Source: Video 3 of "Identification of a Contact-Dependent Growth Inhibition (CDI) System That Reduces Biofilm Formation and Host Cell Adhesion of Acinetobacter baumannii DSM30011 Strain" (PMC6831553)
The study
CDI systems deliver the C-terminal part of a large CdiA protein (CdiA-CT) into neighbouring bacteria; a partner protein, CdiI, provides immunity. The authors found two predicted CDI loci in this strain and test what each CdiA-CT does when produced inside Escherichia coli. CdiA2-CT carries a predicted nuclease domain.

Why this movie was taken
E. coli MG1655 carries both normal RecA and RecA-GFP (green), expressed from the chromosome from recA promoters. RecA works in homologous recombination and is known to assemble into large structures in response to DNA lesions, so the distribution of green signal is used as a reporter. CdiA2-CT is produced from an arabinose-inducible plasmid, here without its immunity protein CdiI2; a companion movie includes CdiI2. Cells are in a microfluidic chamber at 37°C with 1% arabinose. Single panel, green fluorescence over a grey image of the cells; one frame every 10 min, printed clock 0 to 190 min. Scale bar 5 µm.

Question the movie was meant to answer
Does producing CdiA2-CT affect the distribution of RecA-GFP in the cells, and if so, when and how?

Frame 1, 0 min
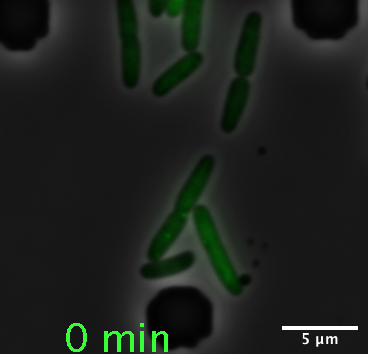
These E. coli cells carry a DNA-damage sensor, RecA-GFP, made alongside untagged RecA. RecA normally sits ready in the cytoplasm. When a break or a stalled fork exposes single-stranded DNA, RecA polymerises on it into a filament that searches for a homologous copy to repair from, and that also triggers LexA self-cleavage, which derepresses the SOS genes, recA among them. The reporter can therefore respond in two ways: by gathering into foci or larger structures, and by growing brighter. Arabinose makes each cell produce CdiA2-CT in its own cytoplasm, bypassing delivery by a neighbour. With no CdiI2 to neutralise it, the predicted nuclease, if it attacks DNA, should draw RecA onto lesions.

At the start the population looks mostly undamaged. RecA-GFP is spread through nearly every cell, and the rods are mostly about 3.5–4 µm long, several still paired end to end after recent or ongoing division. One cell of the lower pair already holds a small focus or two, probably the occasional spontaneous lesion or fork problem known from unstressed E. coli, though early toxin action cannot be excluded. Brightness varies between cells, and the roughly 6 µm rod is among the brightest, which could mean mild SOS induction or simply expression differences.

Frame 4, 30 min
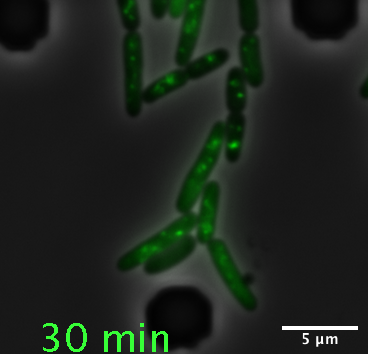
Between 20 and 30 min RecA leaves its diffuse pool and gathers into several foci in nearly every cell. This probably means that CdiA2-CT has accumulated enough to damage DNA at many sites and RecA is polymerising on the exposed single strands. Up to 20 min RecA-GFP stayed mostly diffuse while the cells grew and divided, a delay that fits toxin synthesis if arabinose arrived near time zero. The near-synchrony fits each cell making its own toxin.

In the newly divided pair with the brightest foci, the surrounding cytoplasm has darkened, so existing RecA is being redistributed, whether or not SOS has begun raising its synthesis. Divisions still finish during this interval, so any SOS block on septation is not yet general. The small, dim cell near the pillar remains diffuse, perhaps through weaker toxin expression.

The early focus had faded by 20 min, favouring a spontaneous, repaired lesion. The 6 µm rod divided normally, so its length reflected approaching division. Linking the foci to toxin activity still needs the CdiI2 comparison.

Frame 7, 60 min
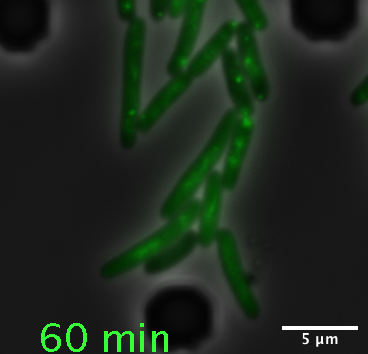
Division now lags behind growth. No cell fully in view divides after 30 min, and the longest reach about 8–8.5 µm, past the roughly 6 µm at which one rod divided earlier. This is probably the SOS checkpoint, in which SulA blocks FtsZ, although the movie does not report SulA.

RecA is being released from its first assemblies, at a different pace in each cell. By 40 min the foci are dimmer, but they remain numerous through 50 min and become fewer only by 60 min. One of the pairs with emptied cytoplasm refills by 40–50 min. The brightest-focus pair refills only partly and stays punctate; in its lower daughter total RecA-GFP hardly changes from 30 to 50 min, so RecA there is moving between filament and pool rather than accumulating. That daughter carries a focus at each end at 50 min, then several along its length at 60 min as its overall signal begins to rise. Some lesions may therefore be repaired while damage or RecA assembly continues. In the longer lower cells, the foci give way to a hazy axial band, perhaps nucleoid-associated or early bundles; slight defocus may soften it.

The dim cell near the pillar has barely elongated, from about 3.6 to 3.9 µm, so low metabolic activity could explain its lack of response as well as weak toxin expression does.

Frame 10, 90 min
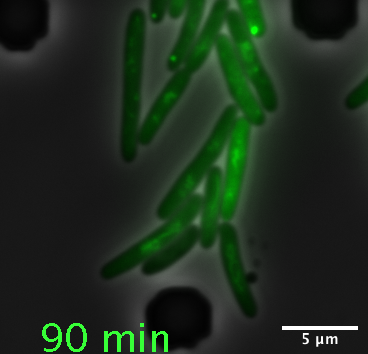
RecA levels now diverge between cells, which could reflect uneven SOS induction. In the two cells meeting pole to pole at the centre, RecA-GFP nearly doubles throughout the cytoplasm between 60 and 90 min as they elongate from roughly 4.5 to over 6 µm. The lower one brightens while its polar focus is still intensifying at 80 min, so released RecA alone cannot explain the gain; new synthesis is likely. That synthesis need not report damage: in the companion movie with CdiI2, RecA-GFP also more than doubles by 90 min in dividing cells. By 90 min the polar focus is gone, leaving axial patches, while its neighbour is almost uniform. Polar foci may be RecA stores rather than lesions; in other E. coli work such stores dissolve after UV and flood the cell with RecA (PMC6363387). A third cell beside the pair starts to brighten from 80 min while it still holds patches.

The lower cells do not brighten, so any damage does not raise RecA equally everywhere. Several instead rearrange it into elongated structures: the longest lower cell joins two patches by a thin strand at 90 min, and its short neighbour forms a band along one side. These are plausibly filaments or early bundles, making defocus a weaker explanation for the earlier axial haze.

No cell fully in view divides. The longest reaches about 10 µm, consistent with continued septation block, but several lower cells barely lengthen, so growth itself is slowing there, perhaps from unrepaired damage or toxin burden.

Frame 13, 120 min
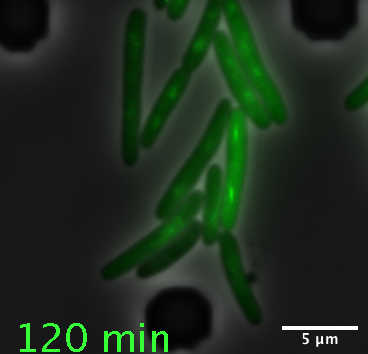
Cells are now assembling RecA into compact, elongated structures, whether or not they raised its level. In the brightest cell, whose overall RecA-GFP has stopped rising, the diffuse axial patches sharpen by 100 min into two streaks, one in each half, which are still present at 110 and 120 min. At 100 min the short neighbour gathers RecA into a bright streak about 1.3 µm long, which loosens again by 110 min, while the longest lower cell keeps two patches joined by a thin strand before they draw into one patch. These are probably RecA bundles, extended structures that form around double-strand breaks in other E. coli work and were proposed to serve an extensive homology search (PMC6028544). The brightest cell's upper neighbour forms a thin strand across its width at 110 min that has become a rounded patch by 120 min, so some assemblies are short-lived. The third bright cell loses its strongest foci by 100 min as its cytoplasm finishes brightening, possibly a slightly later induction.

Growth also differs between cells. The brightest lengthens from nearly 7 to about 8 µm without dividing, whereas several dim lower cells hardly grow and their assemblies fade partly by 120 min; whether this means repair or failing assembly cannot be told.

The dim cell near the pillar has now lengthened from roughly 4.5 to 5 µm, so low metabolic activity explains its weak response less well than I suggested.

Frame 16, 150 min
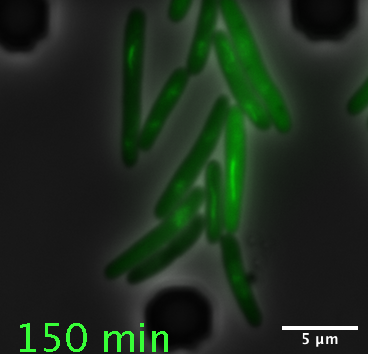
RecA bundles are now being rebuilt between frames, so the streaks are dynamic assemblies, not fixed deposits. In the brightest cell, the upper streak disperses by 130 min and one reappears there at 140 min as the lower one weakens. By 150 min both have given way to a single midcell bundle about 2.5 µm long. This could be repeated homology search and repair, or fresh assembly at new breaks; RecA filaments at single breaks in other E. coli work last about 9 min (PMC8443446), so 10-min sampling cannot show whether the two streaks merged. Its upper neighbour also builds two structures by 140 min, a streak near one pole and a patch in the other half, and both loosen by 150 min.

Bundling continues in cells that never raised RecA. The short neighbour, which formed a streak earlier, draws RecA into a thin, wavy filament along much of its length, and the cell of just over 10 µm turns scattered weak patches into a streak about 1.3 µm long in one half at 150 min. RecA assembly is therefore not failing in slow-growing cells.

The end-to-end pair, already divided by 30 min, moves apart; no bundle-forming cell fully in view divides. The dim cell near the pillar lengthens to over 6 µm without obvious bundles, so it is clearly growing, while several others barely elongate.

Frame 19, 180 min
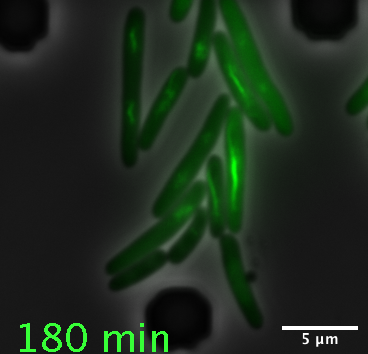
RecA bundles now persist and gather material from the cytoplasm. In the brightest cell, the midcell bundle lasts the full 30 min. By 180 min it is brighter, with thin tails running toward both poles, while the surrounding cytoplasm dims. This suggests sustained assembly on unrepaired breaks, with free RecA drawn onto it. In a cell of the upper bright pair, a short streak near one pole at 160 min appears progressively nearer midcell and longer by 180 min, as might occur when a bundle extends during homology search. The 10.5 µm cell now has a structure in each half, while the short neighbour's thin filament fades and then re-forms.

The dim cell near the pillar divides by 160 min, and its daughters grow to about 4 µm. It is therefore neither metabolically inactive nor blocked in septation, so weak toxin production again looks likely, perhaps after plasmid loss or poor induction. Most bundle-containing cells barely elongate and do not divide, consistent with lasting damage.

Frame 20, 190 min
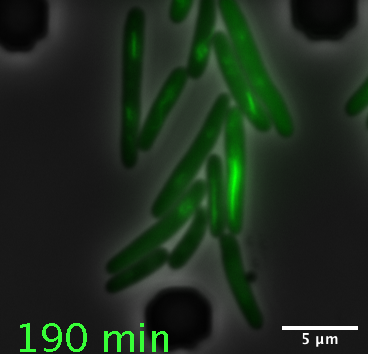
RecA bundles keep remodelling even where they persist, so repair activity probably continues without visible recovery. In the brightest cell, the bundle thickens and its strongest part extends toward the lower pole, while the rest of the cytoplasm still holds diffuse RecA. In the upper bright pair, the streak is now shorter and about 1.5 µm nearer the pole. This reverses its earlier drift, so my idea of steady extension during homology search is weakened; it may shuttle or disassemble and re-form. The 10.5 µm cell's lower structure fades while its upper one remains.

Bundle-containing cells neither divide nor measurably elongate, whereas the two dim daughters near the pillar lengthen to about 4 and 4.5 µm with mostly diffuse RecA. In this one lineage growth continues where RecA assembly is weakest, consistent with less toxin there.

Overall, RecA moves from a diffuse pool to foci by 30 min, then to dynamic elongated assemblies from about 90–100 min. In the CdiI2 companion, cells keep dividing and fill the field, with foci only in scattered cells and no comparable synchronous wave. The immunity protein thus prevents the response, which ties it to CdiA2-CT activity, most likely through DNA damage.

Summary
RecA polymerises on single-stranded DNA exposed at lesions, where it searches for a homologous copy and triggers the SOS response. Each cell here makes CdiA2-CT, a predicted nuclease, without CdiI2. Through 20 min RecA-GFP stays mostly diffuse while cells grow and divide. By 30 min nearly every cell holds several foci, consistent with many lesions once toxin accumulates. The foci dim by 40 min but stay numerous through 50 min and thin out by 60 min as RecA returns to the cytoplasm. Between 30 and about 90 min most cells elongate without dividing, probably through SOS-induced SulA, then most nearly stop growing at 5–10 µm; the brightest lengthens until about 150 min. From 70–90 min a few cells brighten throughout, suggesting new RecA synthesis, and then level off. From about 90–100 min bright and dim cells alike form elongated RecA assemblies that dissolve, re-form and reposition; the brightest cell holds a bundle near midcell from 150 to 190 min. One dim cell without bundles grows throughout the later period and divides by 160 min, perhaps because it makes less toxin.

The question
Yes: RecA-GFP changes from diffuse (0–20 min) to multiple foci in nearly every cell (30 min), then to axial patches (60–90 min) and dynamic bundles in many cells (about 100–190 min). The clearest evidence is 20 against 30 min, then 120, 150 and 190 min in the brightest cell and the 10.5 µm cell. The companion with CdiI2 supplies the control: cells keep dividing at normal length until they fill the field, and foci appear only in scattered cells, never as a wave through the population. Imaging and medium alone therefore do not explain the response, although this rests on one field of each. Brightness is a poor readout, because RecA-GFP also more than doubles by 90 min with CdiI2; the distribution is what differs. RecA reports lesions indirectly, so whether CdiA2-CT cuts DNA itself, or damages it by stalling replication, remains open.

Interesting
1. RecA assembles in two phases: near-synchronous foci, then bundles about an hour later. In other work, a replication-dependent break draws only a brief RecA focus, whereas breaks cut by a rare-cutting enzyme give long bundles (PMC6028544), and thin search filaments last about 9 min (PMC8443446). The bundle seen here for at least 40 min could therefore mark breaks that are not being repaired. Early lesions may be repaired until damage outlasts repair, or bundling may need more RecA. Confidence in the sequence is high, in the cause low. Test: image faster with a DNA-end marker such as Gam-GFP, and repeat in a *recB* mutant.

2. RecA levels diverge: a few cells brighten strongly, yet dimmer ones build elongated assemblies at about the same time, so high RecA seems unnecessary for bundling. Uneven SOS induction, differing toxin dose or ordinary expression differences could explain the spread, since cells also brighten and vary with CdiI2. Moderately sure of the independence, unsure of the cause. Test: add an SOS reporter and tagged toxin, and use non-cleavable LexA.

3. The dim cell near the pillar first grows slowly, then divides, and its daughters keep growing with mostly diffuse RecA. It may have lost the plasmid, induced poorly or carried a toxin mutation. Confidence is low from one lineage. Test: follow many lineages with a plasmid marker and a toxin-expression reporter, then recover and sequence survivors.

